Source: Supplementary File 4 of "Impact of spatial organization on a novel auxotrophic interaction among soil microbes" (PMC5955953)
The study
The authors grow the plant-root fungus Serendipita indica and the soil bacterium Bacillus subtilis in defined media, alone and together, to look for metabolic interactions and the effect of spatial arrangement.

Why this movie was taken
Files 3 and 4 are cited together for time-lapse microscopy of the two species inoculated at separate points on thiamine-free agar. The file has no descriptive caption, so how File 4 differs from File 3 is unsure. It is unlabelled greyscale transmitted light (×4 objective); there is no fluorescent marker and grey level is used as a rough measure of growth. The view is one long horizontal strip of adjoining fields across the culture; joins and brightness steps between fields are not biological. In the related plates the fungus is on the left and the bacterium on the right, but nothing in the frames labels them. Incubation at 30 °C. Printed clock 00:00 to 31:00, apparently hours:minutes; 187 frames would then be about 10 min apart, although the methods state 1 h intervals. Scale bar 1 mm.

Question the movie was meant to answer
How does growth change over time at different positions across the strip?

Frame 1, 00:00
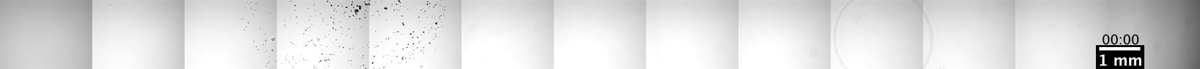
The system is two root-associated microbes placed apart on a shared agar sheet, able to affect each other mainly through what they release into it. Serendipita indica grows by germinating spores, extending hyphae at their tips and branching into a mycelium; Bacillus subtilis divides as rods and builds a dense colony. Both need thiamine, whose diphosphate form is a cofactor for central carbon enzymes such as pyruvate dehydrogenase. B. subtilis is known to make its own, whereas later work describes S. indica as unable to produce it and dependent on B. subtilis, other soil organisms or plants (PMC11440039). Thiamine-free agar therefore asks whether the fungus can grow alone, or only where and when a neighbour supplies what it lacks, against possible competition or inhibition by that bacterium.

At 00:00 neither partner shows growth. Scattered dark particles within a patch about 5 mm across are probably the fungal inoculum; S. indica chlamydospores are only about 20 µm long, so the larger particles would be clumps. No hyphae leave them, and the close-up shows bare agar beyond the outermost ones. Some 9 mm from the patch edge, a faint ring about 2.4 mm wide probably marks the bacterial droplet, its cells too small and sparse to darken the field. The gap is clear, so any exchange must first rely on diffusion.

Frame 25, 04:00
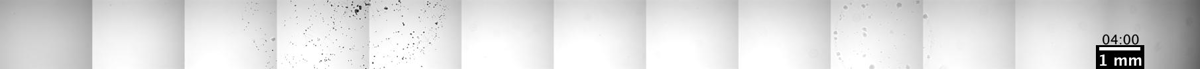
The bacterium has begun to grow while the fungus is only just germinating. The faint ring mostly fades over the first two hours, probably as the droplet's liquid soaks into the agar or evaporates. Specks then appear inside its footprint by about 02:20, and by 04:00 the largest have become discrete spots roughly 0.1 mm wide. These are probably Bacillus subtilis microcolonies, supporting the earlier reading of the ring as the bacterial inoculum. Several lie along the former rim, where a drying drop tends to leave cells. The large spots sit beside much smaller ones, so founders probably differed in number or lag; 0.1 mm in four hours would be fast for a single cell, so the largest may have started as clumps.

Growth without added thiamine fits a bacterium that makes its own, although carried-over stores could also support early divisions. The presumed fungal particles keep their positions, but by 04:00 a few put out short, very faint threads, the first of them probably by 03:00 to 03:30. Spores are therefore sending out germ tubes with the bacterial footprint still about 9 mm away, too early for help to have diffused across, so this first step probably runs on stored or carried-over vitamin.

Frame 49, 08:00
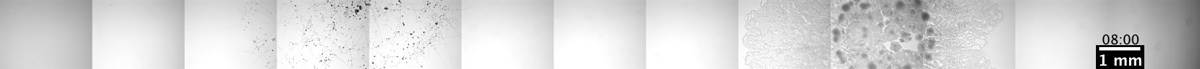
The bacterium switches from growing in place to spreading collectively. Until about 05:20 the microcolonies enlarge as compact discs; by 06:00 the largest have thrown out thin sheets that merge, while small neighbours stay compact. Lobed fronts then advance both ways at roughly 0.6–1.3 mm/h, fastest early on the fungal side. That is too fast for division pushing cells outward, so the cells are probably swarming with flagella or sliding on secreted surfactant such as surfactin. The start in the largest colonies suggests a density threshold. Dense cores remain and darken as cells accumulate, and small bare pockets persist.

The fungus moves from germination to hyphal extension: the threads that were barely resolvable at 04:00 are plain by 05:00 and link many particles by 08:00, confirming this as the fungal inoculum. The longest tips then stand about 0.7 mm outside the patch toward the bacterium and 0.4 mm on the other side. The bacterial front is still nearly 7 mm away, and diffusion across that gap should take many hours. Hyphae emerge on the near and far sides alike, so stored or carried-over thiamine probably fuels this first growth.

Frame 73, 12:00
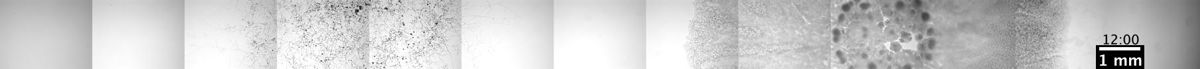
The bacterium begins to spread unevenly: the front facing the fungus slows steadily, while the far side keeps launching thin sheets. The near front gains about 1.5 mm but slows from roughly 0.55 to 0.2 mm/h. The dense far edge gains slightly more and is still moving at about 0.3 mm/h; from 10:00, thin rounded lobes bulge out of it and expand at nearly 1 mm/h, reaching some 0.9 mm ahead by 12:00. The bacterium therefore still has the motility and surfactant to spread fast somewhere, so a colony-wide switch to matrix production fits poorly. Local wetness of the agar, or something acting on the near side, is more likely. The sheet darkens as cells accumulate, most on the far side; its sudden smoothness there reflects refocusing, not a change in the cells.

The fungus keeps growing without contact: its hyphae branch into a denser mesh, and leading hyphae gain about 1.2 mm toward the bacterium and 1.0 mm away from it, leaving a gap of about 4 mm. Small molecules could now be reaching its near edge, but the similar outgrowth on the far side shows no clear bias toward the bacterium. Stored or carried-over thiamine therefore remains a plausible fuel, and bacterial help is unproven.

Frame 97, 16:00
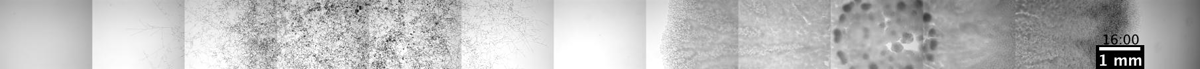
The bacterium's spread becomes clearly lopsided, as the far side fills the ground its thin sheets had opened while the front facing the fungus keeps slowing. The thin layers ahead of the far edge darken into separate patches by about 13:20 and merge with the main sheet by 15:20, so scouting layers of cells came first and thickened later. The dense far edge gains about 1.7 mm, fastest near 14:00 to 15:00 at over 0.5 mm/h as the patches fill, against roughly 0.6 mm on the fungal side, where it falls to about 0.1 mm/h. Fungal products or nutrient competition could be holding back the near side, but locally wetter agar on the far side would also fit. The old microcolonies and bare pockets persist.

The fungus thickens its mesh by branching, and its exploration now leans the other way: leading hyphae gain about 1.4 mm on the side away from the bacterium and about 0.7 mm toward it. With just under 3 mm still separating them, tips do not grow preferentially toward the neighbour, so thiamine supply from the bacterium remains unproven. Mild restraint near the bacterium, or chance differences between a few long hyphae, could produce the lean.

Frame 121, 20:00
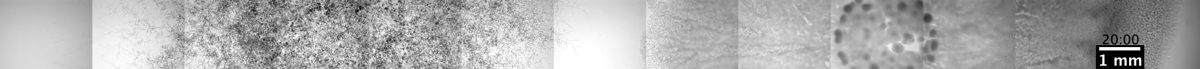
The fungus thickens rapidly on both flanks, mainly by branching: hyphae fill the gaps between older ones, and the dense mesh moves outward behind fine leading hyphae. Just outside the original patch, light transmission falls by about 20% on the side away from the bacterium and 15% on the facing side; farther out, at 1.5 to 2.5 mm, the facing side loses more. Branching thus shows no consistent side preference. Exploration does: leading hyphae gain about 2 mm away from the bacterium but only about 1 mm toward it, leaving 1–1.5 mm of clear agar. If thiamine from the bacterium were limiting, the near side should gain first, unless diffusion had already evened it out. The longer far-side tips fit nutrient depletion or mild inhibition near the bacterium, or local differences in the agar. Sustained growth makes stores alone a less comfortable explanation, but this strip has no fungus-only part, so feeding remains unproven.

The bacterium keeps its asymmetry, gaining roughly 1 mm at the far front and under 0.5 mm toward the fungus. The near front still creeps forward, so any restraint is partial. The sheet's interior barely changes, with old microcolonies and bare pockets persisting, so expansion is now mostly at its edges.

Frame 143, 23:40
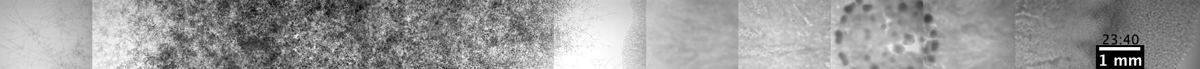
The fungus is both filling in and spreading outward, and its first hypha reaches the bacterium. Side branches steadily close the pores of the older mesh, and the margin facing the bacterium, paler at 20:00, is now nearly as dense as the rest. Fine leading hyphae push into the clear gap, mostly leaving about 0.3–0.5 mm, but at 23:40 one tip lies against the bacterial front as closely as this magnification can show. On the other side, leading hyphae cross about 1 mm of open agar and reach the end of the strip near 23:00. The near side's filling weakens my suggestion of strong inhibition or depletion there. It would fit a diffusible bacterial supply such as thiamine, but ordinary infilling behind earlier tips would look the same, and the far side still advances freely.

The bacterium creeps about 0.4 mm toward the fungus as a thin, rounded lobe, neither halting nor clearly accelerating as that first hypha arrives. Its far front also slows and gains a similar amount before nearing the edge of view, so the earlier asymmetry has shrunk; local agar wetness or a transient motility burst now explains it better than fungal restraint. The smoother texture behind the near front appears abruptly, probably from refocusing.

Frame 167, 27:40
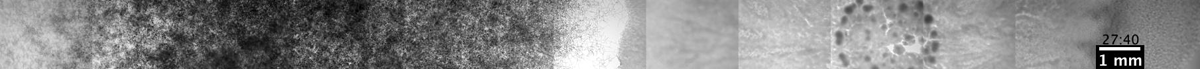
The fungus keeps gaining almost everywhere while the bacterium's advance toward it ends at their first contacts. Hyphae that had only explored the agar away from the bacterium branch into a patchy mesh, and about 2 mm there darkens, so tip extension came first and lateral branching followed. The older mesh also thickens strongly: its light transmission roughly halves in the half away from the bacterium and falls by about 30% in the facing half, though these halves meet at a field join and part of the difference may be optical. The gap-side mesh thickens more slowly. Slower infilling near the bacterium fits depletion or mild restraint there, and gives no sign of feeding, although a mycelium could carry vitamin inward to distant tips.

The bacterial front creeps 0.1–0.2 mm, mostly before 26:00, then stands almost still. Several leading hyphae now reach it. Between two of them the front stays in a shallow bay, with a dark rim from about 25:20 that deepens, while neighbouring parts edge slightly ahead. The outermost 0.3 mm of sheet also darkens. Cells are probably piling up at a stalled edge, with hyphae or the water film along them pinning it locally. No damage to hyphae or bacteria is resolved. The microcolonies and bare pockets persist.

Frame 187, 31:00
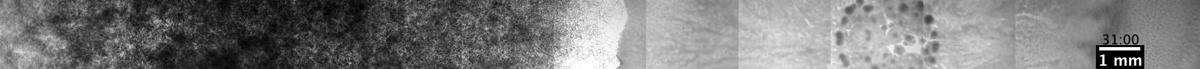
The fungus keeps thickening on a gradient, most away from the bacterium and least beside it, while the bacterium has essentially stopped expanding. In the outermost millimetres pale pockets shrink, dark patches join and transmission falls by 30–40%. Their blurred outlines suggest layers above or below focus, perhaps aerial or agar-penetrating hyphae. The older mesh still loses about a third of its remaining light in the half away from the bacterium, but about a fifth in the facing half and less at the near flank.

Toward the bacterium, a fine hyphal network crosses the gap and several tips abut the front; damage cannot be resolved. The front moves no more than about 0.05 mm, and the dark rim of its small bay strengthens, consistent with cells accumulating at a stopped edge. Microcolonies and bare pockets stay intact. Texture behind the front returns abruptly, supporting refocusing rather than changing cells.

Overall, the fungus grows for over a day beside B. subtilis, but not in the pattern expected if the bacterium were its only source of thiamine. In the companion two-point culture (File 3), fungal thickening is concentrated on the flank facing the bacterium and stays sparse elsewhere. Here it is dense throughout, so vitamin probably came from the whole agar or the inoculum; that is an inference, since neither file is captioned.

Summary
Two root-associated microbes share an agar sheet described as lacking added thiamine, their inocula about 9 mm apart. Identities are inferred from growth form and the related plates. *Bacillus subtilis* microcolonies appear in the droplet footprint by about 02:20. Near 06:00 the largest release thin sheets that spread at up to roughly 1.3 mm/h, too fast for division alone, so swarming or surfactant-aided sliding is likely. The front toward the fungus slows steadily from about 08:00 and stops near 26:00; the far side sends thin lobes ahead from 10:00 and fills them by about 15:20.

*Serendipita indica* germinates by about 04:00, before bacterial products could have crossed the gap. Fine hyphae explore first, then branching fills the space behind them. Hyphae reach the strip's end away from the bacterium near 23:00 and touch the bacterial front from about 23:40. Later work calls the fungus thiamine-dependent (PMC11440039), but its dense growth on both sides here does not single out the bacterium as the source.

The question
Largely answered in order and rate, not in cause. The bacterial footprint fills by 08:00, its sheet covers both sides by 16:00, and its interior then changes little. The fungal inoculum becomes a mesh by 16:00 and keeps darkening to the end. Both flanks thicken together until about 20:00; after 24:00 thickening is graded, fastest away from the bacterium and slowest beside it, while the gap becomes a thinly colonised strip. Light loss is not biomass, fields join with brightness steps, and bacterial and fungal darkening are not equivalent. This strip has no fungus-only control. Two companion movies show hyphae without a visible bacterial sheet: one (File 1) stops thickening by about 30 h, the other (File 2) continues past 70 h. They probably differ in thiamine, but are uncaptioned.

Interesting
First, this fungus behaves unlike the one in the companion two-point culture (File 3). There, mesh concentrates on the flank facing the bacterium, as feeding predicts; here it is far denser and thickens everywhere. The difference is clear, the cause a guess: vitamin in this agar or inoculum is most likely. Measured thiamine, fungus-only strips and a thiamine-deficient bacterium would test it.

Second, leading hyphae extend about twice as far away from the bacterium as toward it from 12:00 to 20:00, and late thickening is weakest beside it. Nutrient depletion or mild restraint could act; many *B. subtilis* isolates reduce *S. indica* growth on plates (PMC6930893). I am moderately sure of the bias in this one strip. Varied spacing and bacterial filtrate would help.

Third, the bacterial front slows while hyphae are still millimetres away, so contact did not start the slowing. It finally stops as hyphae arrive, with a dark-rimmed bay between two of them. Local pinning and piling up of cells are likely but unproven. Bacterium-only strips and higher magnification of the contact would tell.

Fourth, founding microcolonies and bare pockets persist from 08:00 to 31:00 while cells spread millimetres around them. Founders may be matrix-bound, and unwetted agar may exclude cells. Motility and matrix reporters would test this.

